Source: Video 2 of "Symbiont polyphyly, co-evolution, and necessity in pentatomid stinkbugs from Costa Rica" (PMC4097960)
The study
The authors characterise the bacteria in the midgut of 13 stinkbug species from a lowland rainforest. They rear some species in captivity, and ask how nymphs acquire the bacteria and whether these affect development.

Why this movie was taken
It belongs to the observations of first-instar nymphs soon after hatching. The only video caption concerns newly hatched (5-10 min post-emergence), still teneral Sibaria englemani. Video2 has no caption of its own, so species, age and treatment are probable, not certain. S. englemani eggs are about 1 mm across, typically 8 per clutch; the outer egg casing is called the chorion. Single colour view, apparently through a stereomicroscope, with no fluorescent marker; colours are natural. Several nymphs surround pale material, presumably the egg mass (unlabelled). No scale bar or clock; playback speed is not stated. Many of the 1231 frames are duplicates.

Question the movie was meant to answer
What do nymphs do at the egg mass soon after hatching, and which body parts move?

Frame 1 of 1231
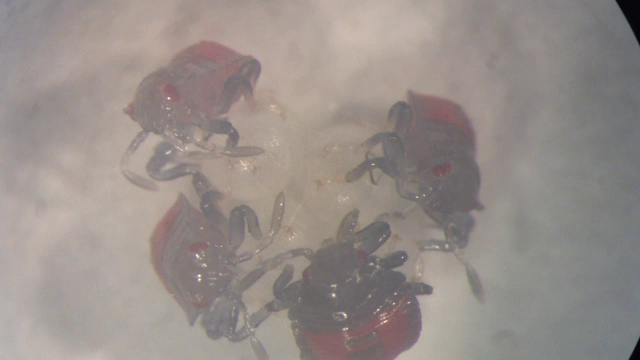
These are probably first-instar stinkbug nymphs, likely *Sibaria englemani*, gathered around the pale mass of what are presumably their egg shells, and at least one already has its beak out. In the nymph across the mass from two side-on neighbours, a slender rod with dark bands near its end leaves the head between the antennae and reaches over the egg material. That position, and the lack of a swollen end segment, mark it as the labium, which sheathes the piercing stylets. In another pentatomid, the resting beak lies along the underside and swings forward to explore food (PMC7469201), so an extended beak suggests probing. Brown marmorated stink bug hatchlings stay at their eggs and probe the chorion (PMC3943947); pentatomids in general swallow bacteria smeared there by the mother, which settle in posterior midgut crypts (PMC7728854). The movie can show beak posture and movement, but not stylets entering or bacteria being taken up.

At the start, at least four nymphs ring the mass, and the nearest, seen from above, points its head inward with its own beak hidden. This nymph and the one across the eggs have dark heads and thoraxes, while the two neighbours look paler and more translucent. Their cuticles have probably tanned to different degrees, as in siblings hatched at slightly different times, though viewing angle contributes and age is unconfirmed.

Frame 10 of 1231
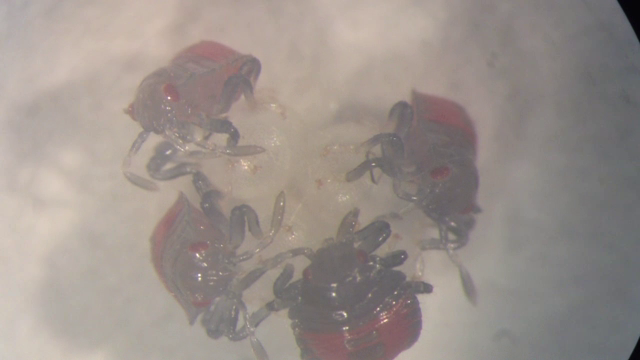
One nymph, the one on the far side of the egg mass from the two neighbouring side-on nymphs, makes a small postural adjustment while the others hold still. The swollen end segment of its outward antenna swings a short way in toward its body, and its trunk pivots slightly, while its legs on the egg side keep nearly the same footholds. That combination suggests leg and antennal muscles adjusting stance and antennal angle, not walking. The antenna moves through open space, so this is probably general sampling or a balance correction, and does not show that the nymph is inspecting the chorion.

Its extended beak says more about the eggs: as the head tips slightly toward them, the banded end of the labium dips a little lower over the egg material. The nymph may be pressing the tip down, or the head may simply carry it; contact is not resolved.

The three other nymphs keep their antennae and legs in place. The cuticle shows no detectable darkening over this short interval.

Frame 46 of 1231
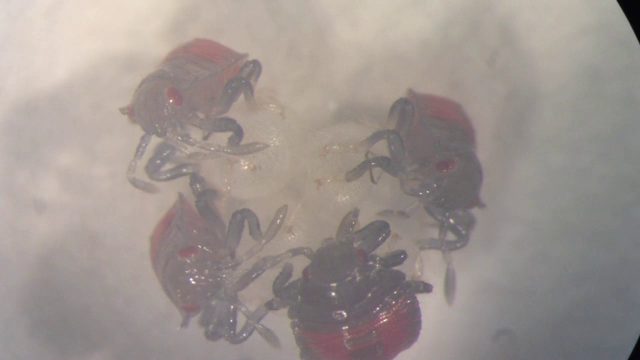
The nymphs are now moving their trunks on planted legs, and what looked like one individual's adjustment is shared by all three side-on nymphs. The antennae lead: the nymph across the egg mass first swings its outward antenna in toward its body. Later its head, and that of the nymph beside the one seen from above, tip away from the eggs, while the farther neighbour's head shifts slightly toward them. Most egg-side footholds stay put, so leg muscles are probably shifting the body over fixed tarsi.

The beak of the nymph across the eggs responds to this rocking. As its head draws back, the labium bends into an elbow and its dark-banded end segments rise until they lie almost level over the egg material, with the tip staying near the same place. The labial joints therefore flex while the head moves, and rocking changes the angle at which the beak meets the eggs. Touch by the tip is likely but not resolved.

The eyes shift in different directions, so image drift cannot explain the movement. The near-coincident timing might reflect a response to neighbours or jostling between touching legs, but one episode cannot show coordination.

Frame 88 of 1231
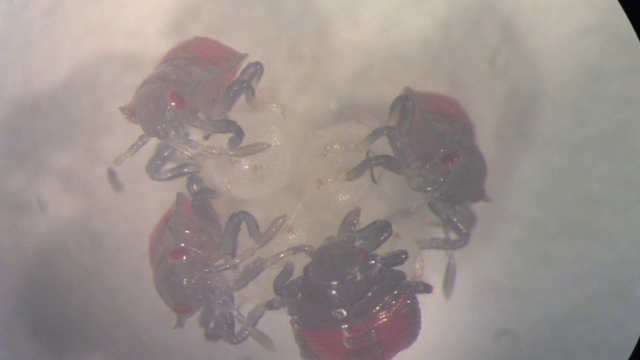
The nymphs begin a second bout of rocking, and the one across the egg mass resets its beak. Late in the interval, as its head tips further from the eggs, the elbow in its labium opens and the beak straightens, its banded end dropping toward the front leg of the nymph seen from above. This looks like the tip being moved to a lower or deeper spot, as in exploratory tapping, although the head's tilt also helps to swing it.

The nymph beside the one seen from above also tips its head back, and a pale rod comes into view between its egg-side antenna and front leg, probably its own extended beak. The farther neighbour holds its outward antenna still at first, then swings it well away from its body, with only a slight head shift toward the eggs. In insects the joint between pedicel and flagellum lacks muscles (shown in hawkmoths, PMC12079665), so the basal joints probably drive this sweep and carry the sensory tip through open space. The antenna of the nymph across the eggs moves a little inward and back.

Egg-side footholds largely hold, and the nymph seen from above stays put. Recurring rocking with beak movement fits probing better than balance alone, but contact with the chorion is unresolved.

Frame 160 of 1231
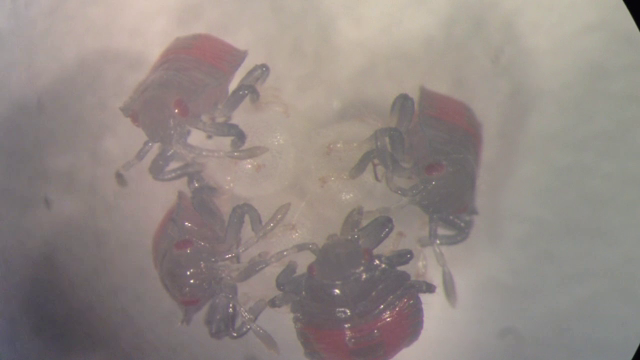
The nymphs keep rocking over planted legs, and the nymph across the egg mass now reaches its beak farther over the eggs. At first its straightened labium points low and is hard to make out. Around mid-interval its head swings back toward the eggs and the whole beak sweeps with it, still straight, so that the banded end lies well out over the egg material. Its tarsi keep their footholds, so the legs are probably tilting the body over a fixed base and carrying the beak to a new spot. A straight beak moved from place to place fits exploration of a surface, as another pentatomid does before inserting its stylets (PMC7469201). Its hanging antenna changes angle as the head carries the base inward.

The farther neighbour sweeps its outward antenna away and then part-way back, while its head leans toward the eggs. The nymph beside the one seen from above partly undoes its backward tip. These two show both eyes, so we see them partly face-on, and an eye shift there may be body roll. The nymph seen from above stays put.

No stylet entry can be seen, and the unequal movements weaken a single shared disturbance as the cause.

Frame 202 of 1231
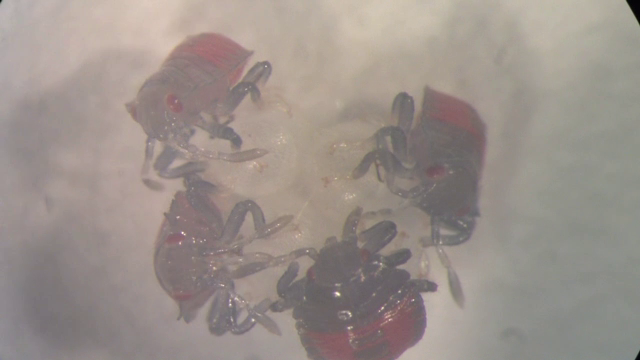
The nymph beside the one seen from above rocks back and bares its extended beak. It is still at first, then tips its head back quickly, with both eyes shifting away from the eggs together, which suggests pitching more than sideways roll. As the head withdraws, a pale jointed rod stands clear between its egg-side antenna and its front leg, still reaching toward the eggs. This is most likely the labium, drawn out straight by the head's retreat. Its main footholds hold, so the legs are probably extending under the thorax. The beak is not folded away, so this looks more like repositioning during probing than its end.

The nymph across the eggs, the main mover before, now makes only a small trunk and antennal shift, but the end of its beak settles from a slant to nearly level over the egg material.

The farther neighbour swings its outward antenna in toward its legs early and leaves it there; later its head turns so that the visible eye moves away from the eggs. Its egg-side antenna barely shifts its tip over the egg, perhaps keeping a sensory contact, though touch cannot be confirmed. The staggered timing favours individual rhythms or local jostling.

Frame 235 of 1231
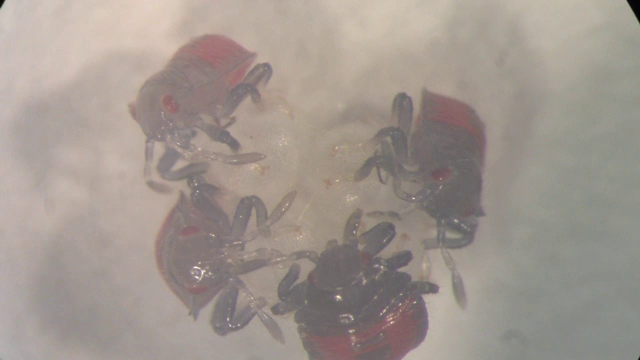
The nymph beside the one seen from above pitches forward again, bringing its extended beak with it. After a still start, both eyes shift toward the eggs in a quick stroke and its antennal tips spread apart, the mirror image of the earlier backward tip. Its labium stays visible as a pale rod beside the front leg; the end advances a little farther over the egg material as the head comes in, and then stays there. Its legs change bend at the knees while the foot reaching toward the nymph seen from above holds its place. So the legs probably swing the trunk over fixed feet and push the beak forward, a back-and-forth cycle that suits probing a surface. Balance correction could move the body in the same way, and stylet entry cannot be seen.

The nymph across the eggs shifts only slightly, yet its labium bends again into a sharp elbow late in the interval, with the banded end lying level. In another pentatomid an elbow forms as stylets are driven in (PMC7469201), but here it may just follow from head height. The farther neighbour turns only slightly and the nymph seen from above stays put, so individual rhythms remain likely.

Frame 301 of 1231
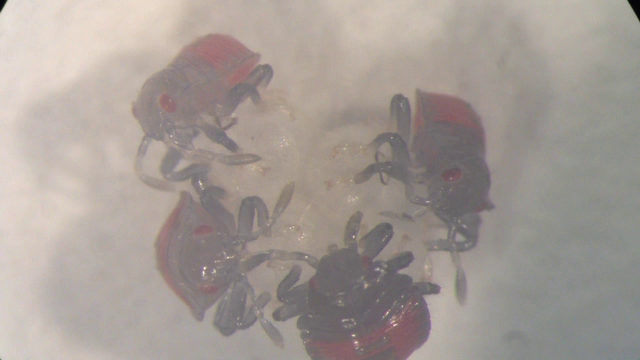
The nymph beside the one seen from above pitches further forward, so its rocking is not a simple two-position cycle, and its beak sinks from view. After a brief hold, both its eyes shift toward the eggs together, more of the back behind its head comes into view, and its outer leg folds sharply at the knee. Its labium drops behind the front leg, so that only the end still shows on the far side of that leg. It then holds the pose. Its legs are probably lowering the beak base toward the eggs, as in a nymph settling to probe, although rest would look similar.

The nymph across the eggs pivots the other way: its eye moves gradually away from the eggs while its egg-side feet stay near their places. Its elbowed beak is drawn back across the egg material with the head but remains extended, so this is a change of place, not a return to rest.

The farther neighbour bows its outward antenna, and the swollen end comes to lie near its sibling's back edge with only a slight head shift. This is probably antennal movement of its own, and may sample the sibling. Opposite movements further favour independent control. The nymph seen from above remains nearly still.

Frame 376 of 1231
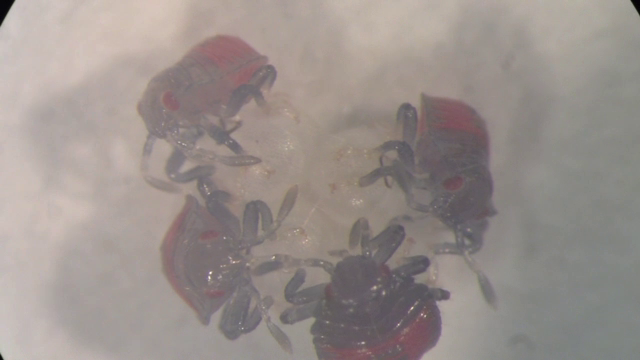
The nymph across the eggs lowers its head and plants its beak in a new posture. About a third of the way in, its eye drops quickly, the sharp elbow in its labium opens, and the end segments swing down into an arch whose tip curves toward the edge of the egg material, partly behind a sibling's front leg. The arch then holds. A beak repositioned and then kept still resembles the change from exploring to sustained probing in other bugs, though the tip's contact is hidden. Its outward antenna swings away from its body at the same time.

The nymph seen from above, nearly still until now, shifts its weight: head and front thorax slide sideways toward the nymph across the eggs, by more than can be explained by image drift. Its egg-side antenna bends as the tip lags behind the moving base, and the opposite feet largely hold, so legs are probably swinging the trunk over anchored tarsi. A small pale pointed part emerges from under the front of its head, either antenna or beak.

The farther neighbour keeps its antennal end near its sibling's back edge throughout. That sibling holds its forward lean, compatible with probing or rest.

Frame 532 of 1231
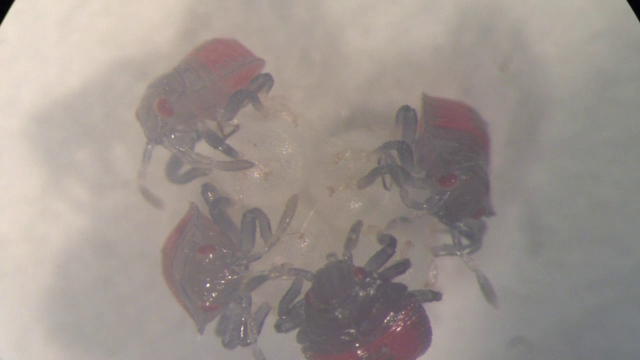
The nymph across the eggs keeps its beak arched over the edge of the egg material for this whole interval, with its head drifting only slightly. After the earlier repeated repositioning, such a steady labium suggests sustained probing at one spot, although stylets and swallowing cannot be seen.

The nymph seen from above reverses its weight shift. Early on, its head and front thorax swing back past their starting place, toward the neighbour beside it, then settle. Its egg-side antenna straightens as the base returns beneath the lagging tip, and its egg-side front leg then folds, so its legs probably swing the trunk and take a new grip. Its beak is hidden.

The farther neighbour sweeps its outward antenna away from its sibling's back edge and brings it back, twice, faster than its head moves, so antennal muscles are probably driving it. The tip lingers near the sibling before drawing off late; touch or chemical sampling of a neighbour is possible, but contact is unproven.

That sibling, long held in a forward lean, gradually sways in the second half: both eyes shift sideways, away from the antenna, and its outer legs refold. Its beak end remains in view beside the front leg, so it is still extended.

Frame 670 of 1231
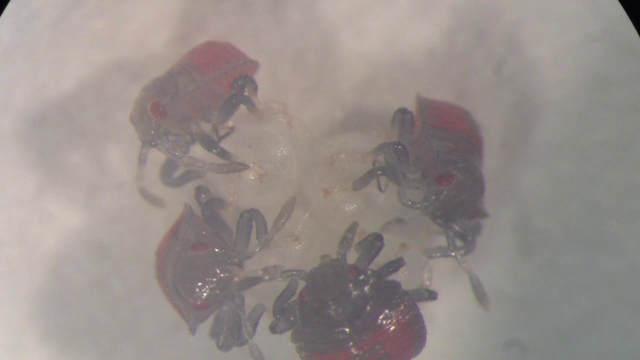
The nymphs hold their places, and two keep their beaks extended at the eggs. The nymph across the mass largely rests, with its labium still arched and its tip down, and the banded beak end of the nymph beside the one seen from above stays visible next to its front leg. Long, still beak postures fit continued probing, though resting with the beak out is possible and stylets are not visible.

The farther neighbour again reaches its outward antenna toward this sibling. The tip swings over early, stays beside or over the upper edge of the sibling's back for more than a third of the interval, then draws off late to near its starting place. Its head barely turns, so muscles at the antennal base probably do the work. In other pentatomids, first instars stay clustered at the eggs (PMC7728854), and repeated touch or scent sampling could help keep the group together. The sibling may equally just lie within a routine antennal arc.

As the antenna arrives, the sibling sways slightly, its eyes moving back a little toward the antenna; touch, jostling or its own rhythm could explain this. The farther neighbour also refolds its hind leg, and the nymph seen from above unfolds an egg-side leg.

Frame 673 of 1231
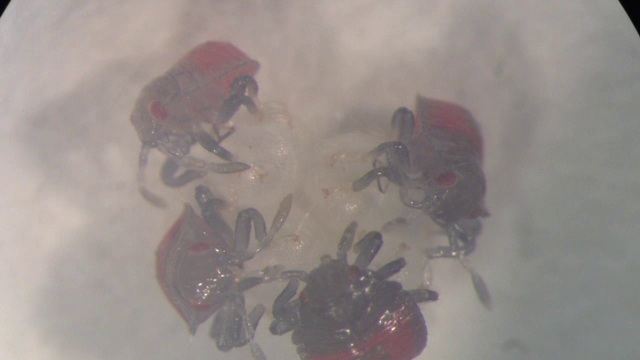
The nymphs are essentially at rest over this very short interval. All four keep their places around the eggs, with the same footholds and leg bends. The nymph across the eggs turns its head and outward antenna only very slightly away from them, and its labium keeps the same arch. Neither this nor any other shift is large enough to count as a new bout of rocking or sampling.

The farther neighbour's outward antenna stays hanging where it settled after its last reach toward its sibling, with no immediate return. So these reaches are probably separate episodes with pauses between them, although this interval is too short to measure a rhythm.

The pause is not a return to a resting beak: the nymph across the eggs and the one beside the nymph seen from above still have the labium extended. That fits sustained probing, since stylets can work inside the labium without visible body movement, but quiet clustering would look much the same.

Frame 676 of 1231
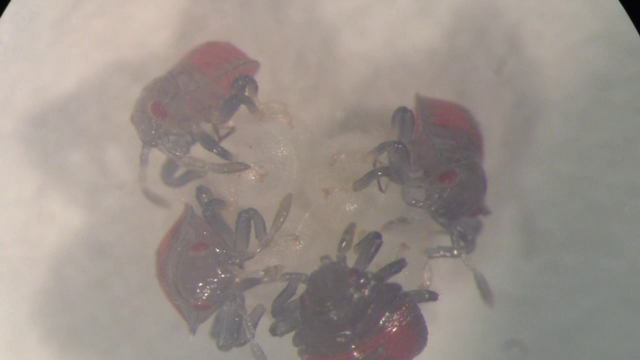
The nymphs remain at rest at the eggs, holding the same footholds, leg bends and head positions over these few frames. The farther neighbour's hanging antenna tip and the outward antenna of the nymph across the eggs shift by barely detectable amounts, too little to count as a new reach or the start of rocking.

The lighting changes here, altering the shadows and the shine on the nymphs' backs, so their paler or darker look is not a change in cuticle tanning, which would in any case be far slower. None of the nymphs startles or withdraws from the eggs, and the two visibly extended beaks stay where they were. The interval is too short to rule out a delayed response. Similar flickers of light came earlier, so this is not a unique stimulus.

The pause continues to fit either quiet clustering or sustained probing, because the beak tips' contact with the chorion and the stylets inside them cannot be made out.

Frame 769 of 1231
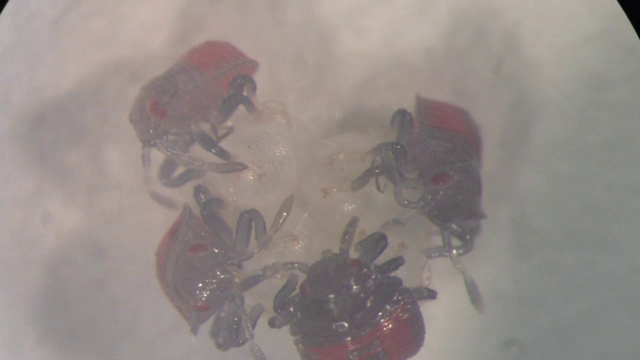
The pause ends early in this interval, with the nymphs shifting again while still planted at the eggs. The nymph seen from above slides its head and front thorax toward the eggs and tilts, bringing both eyes into view, then holds that pose. Its legs are probably swinging the trunk over gripping feet. This takes its hidden beak base closer to the chorion, as a feeding lean would, though resettling looks the same.

The farther neighbour moves its outward antenna tip a short way back to its sibling's edge and leaves it there while its head stays still. This renewed reach, driven by antennal muscles, modestly strengthens the idea of sampling a neighbour. The sibling barely reacts, so its earlier sways need not have been responses to touch.

The nymph across the eggs swings its outward antenna inward and turns its head slightly back toward them. Its labium moves little and keeps the same arch, so the beak stays out through these small head movements, as expected if the tip is held at one spot. The early starts could be a delayed reaction to the light, but similar bouts came before it.

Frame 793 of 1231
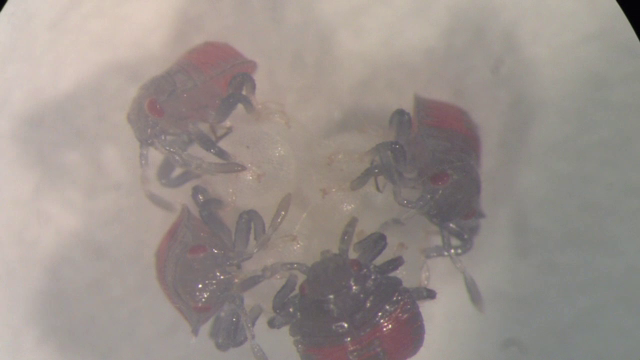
The nymphs are in another pause, broken only at the end as the farther neighbour's outward antenna shifts very slightly at its sibling's edge. The tip stays beside or over that edge for most of the interval, then moves a short way back, with little head movement, so muscles at the antennal base probably help drive it. A lingering tip followed by a small move fits intermittent sampling of a neighbour or simply a resting antenna. Contact remains unproven, and the sibling shows no clear response.

The nymph seen from above holds its new lean toward the eggs, so that move was more than a brief sway; feeding and rest both remain possible. The nymph across the eggs also keeps its posture, with its labium still extended in the same arch. Unchanged beak posture through a second pause supports prolonged probing over casual tapping, but stylets and swallowing remain out of sight.

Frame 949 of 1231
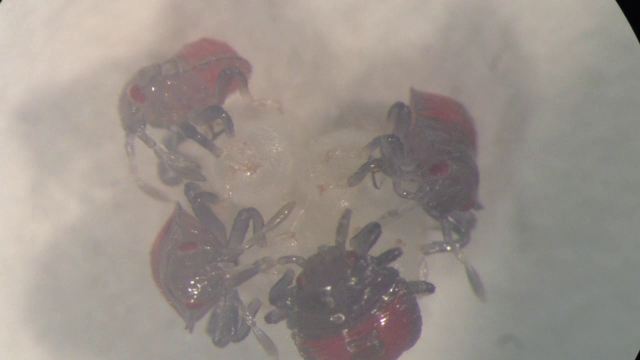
The farther neighbour dips toward the eggs, then makes its largest movement so far, pulling head, antenna and probably beak away. At first its legs refold and its head lowers. A slim pale rod, separate from the club-ended egg-side antenna, then shows beneath its head, reaching down beside the egg; its shape and position make it probably the labium. The head next rises quickly, the eye moving away from the eggs and staying there, while the antenna swings off the egg and a second, slimmer tip comes to lie alongside it. Legs probably push the trunk back and basal muscles retract the antenna. A dip followed by withdrawal suits the end of a probing bout, but resettling could look the same, and no stylets are seen leaving the egg.

Its outward antenna tip stays close to its sibling's edge, apart from a brief gap, even as the head carries the base away. That sibling leans back slightly late on and swings its own outward antenna toward the nymph seen from above. The nymph across the eggs raises its head a little early and its beak arch flattens, but the beak stays extended with the end directed at the eggs. One nymph withdrawing while another keeps its beak out again favours individual control.

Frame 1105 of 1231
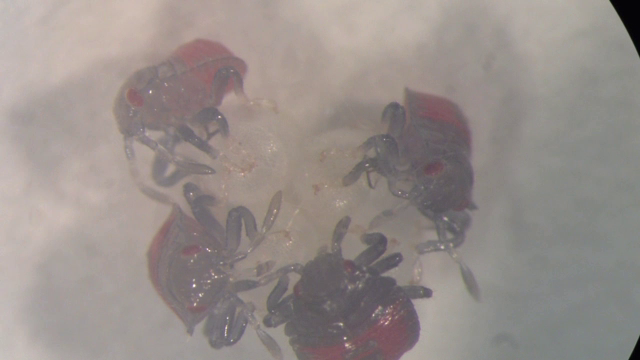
The nymph beside the one seen from above shows its beak moving. It first rocks back a little and the banded end of its labium lifts clear of its front leg, pointing over the eggs. It then leans in, both eyes shifting together, and the beak end swings back toward the leg before showing again beside it late on. Lifting and replacing the beak with the lean is what probing at successive spots would look like, though the tip's contact is not resolved. Its egg-side antenna swings up toward the farther neighbour; the tip moves against the head, so antennal muscles probably contribute.

The farther neighbour keeps its head raised away from the eggs. About midway a front leg refolds, opening a gap beside the rod under its head. That rod is jointed and club-ended like the outward antenna, so it is the egg-side antenna; the slimmer tip beside it, probably the beak, becomes hidden behind it. Its outward antenna's tip stays at its sibling's edge.

The nymph seen from above draws its head back early, partly returns, then draws back again late as an egg-side front leg bends, uncovering more of the beak of the nymph across the eggs. That beak keeps its curve, tip down, while its owner rests.

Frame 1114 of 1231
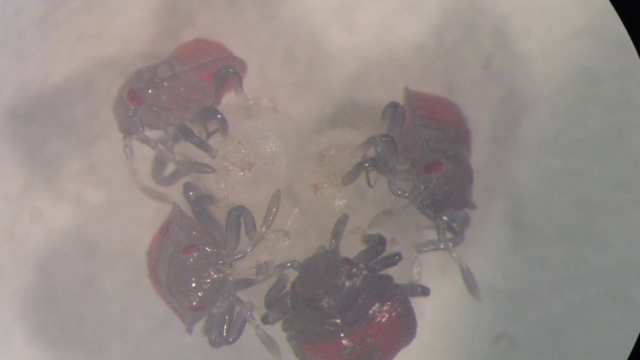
The nymphs are mostly holding still over this short interval, and only the one seen from above moves, by a small amount. It slides its trunk gradually a little toward the neighbour beside it, with its head edging back toward the eggs and its front leg shifting slightly too. This partly reverses its recent drawing back, so that was probably another small weight shift and not the start of leaving. The legs probably make these adjustments, though its feet move slightly as well, so anchored tarsi are less clear here.

Its bent front leg leaves the beak of the nymph across the eggs in clearer view. That labium still curves down toward the pale material and does not move, which supports a sustained probing posture. The sibling beside the farther neighbour likewise holds its banded beak end out beside its front leg.

The farther neighbour keeps its head raised, with its outward antenna tip still beside or over its sibling's edge. Such a steady tip fits resting there better than active sampling.

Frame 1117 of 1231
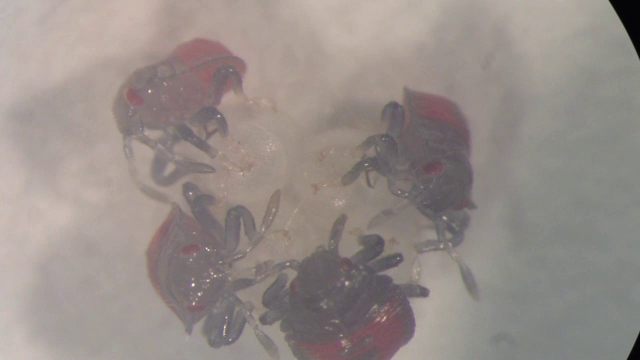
The nymphs are essentially at rest over these few frames, keeping their places, leg bends and head positions around the eggs. The one seen from above may edge a trace further toward the neighbour beside it, but this is too small to count as a new weight shift. Its legs are probably just holding the posture it had settled into.

The nymph across the eggs keeps its labium curved down toward the pale material, and the sibling beside the farther neighbour keeps its banded beak end out, so at least two beaks remain extended through the pause. This fits sustained probing, or simply resting with the beak out.

The farther neighbour's outward antenna keeps the same curve, its tip still beside or over its sibling's edge, and the egg-side antenna under its head does not move. That stillness again fits an antenna resting there better than one actively sampling, although receptors on a motionless tip could still detect scent or touch. The background shading changes slightly with the lighting, so it says nothing about cuticle tanning.

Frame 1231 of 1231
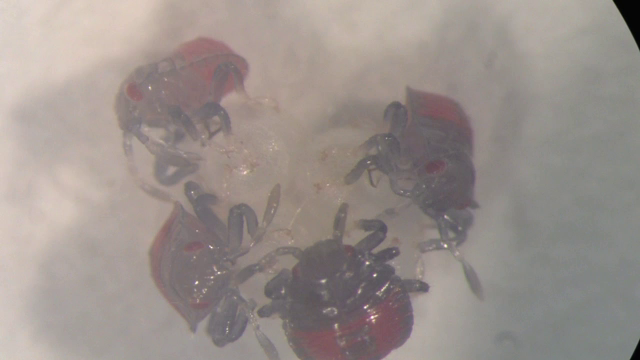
The nymph seen from above first backs away a little, then moves in further than before, while the farther neighbour retracts its antenna. The nymph seen from above extends an egg-side front leg as its head draws back, then gradually slides its head toward the eggs, showing both eyes and more of its back. Leg muscles are probably advancing and tilting the trunk, though its beak stays hidden.

The farther neighbour is nearly still at first. Late on, its egg-side legs refold and the club-ended egg-side antenna pulls back from the egg edge, as the head lifts slightly. A slimmer pale tip then protrudes past the antennal club toward the egg, probably its labium, so the antenna can retreat while the beak stays out. Its outward antenna tip barely leaves its place by the sibling's edge.

The nymph across the eggs keeps its labium arched, tip down, to the end. The sibling mostly rests, though its front leg lifts and covers much of its beak.

All four are still at the eggs when the movie ends. Legs, trunks, antennae and beaks have all moved, each nymph largely to its own timing. This supports probing of the egg mass, but stylet entry and symbiont uptake remain undemonstrated.

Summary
These nymphs, probably newly hatched *Sibaria englemani*, stay around their presumed egg mass for the whole movie, and at least two keep the beak (labium) extended at it. Real time is unknown, so times are frame numbers. In brown marmorated stink bugs, hatchlings probe the chorion (PMC3943947), and pentatomids generally take up smeared symbionts that colonise midgut crypts (PMC7728854).

The nymph across the eggs bends, straightens and shifts its beak repeatedly between frames 1 and about 346, then keeps it extended with the tip down to the end. The nymph beside the one seen from above rocks back with its beak exposed (160–202), pitches forward (202–301), and lifts and replaces the beak in 949–1105. The nymph seen from above sways sideways (301–532) and later withdraws and advances. The farther neighbour repeatedly brings its antenna tip near its sibling, first by 301. It dips to the eggs and then raises its head in 793–949. All four pause around 670–676. The cluster does not disperse.

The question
The movie largely answers which parts move. Legs refold, trunks and heads pitch over mostly fixed feet (160–301, 376–532), antennae swing, sometimes independently of the head (88, 532, 1105), and beaks move too (46, 88, 160, 376, 949–1105).

What they are doing is most likely probing the egg mass. The banded rod between the antennae matches the beak in the study's other movie, captioned as chorion probing, and in another pentatomid a resting beak lies along the underside (PMC7469201). Beak identity is clear in two nymphs, probable in the farther neighbour and hidden in the one seen from above. Firm tip contact, stylet entry, swallowing and symbiont uptake are not shown, and species and age remain unconfirmed.

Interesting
1. One nymph repositions its beak many times, then holds it for roughly the last 880 of 1231 frames. This suggests a search followed by sustained probing at one spot. Confidence is high for the posture, moderate for probing, low for feeding. Tracked labia on smeared, sterilised and dummy eggs, with symbionts counted in the gut afterwards, would test whether the hold marks uptake.

2. The farther neighbour repeatedly places its antennal tip beside or over its sibling and later leaves it there. This could be touch or scent sampling that maintains the cluster, or a resting position. Confidence is high for the movement, low for its function. Comparing live siblings, washed dummies and blocked antennae would test it.

3. The nymphs rock and reposition largely out of step, and two look more tanned than the others. Individual control, perhaps with staggered hatching, seems likelier than a shared disturbance, with moderate confidence; repeated light flickers bring no obvious common startle. Timed hatching, uniform light and tracking of isolated and grouped nymphs would separate age, light and neighbour effects.

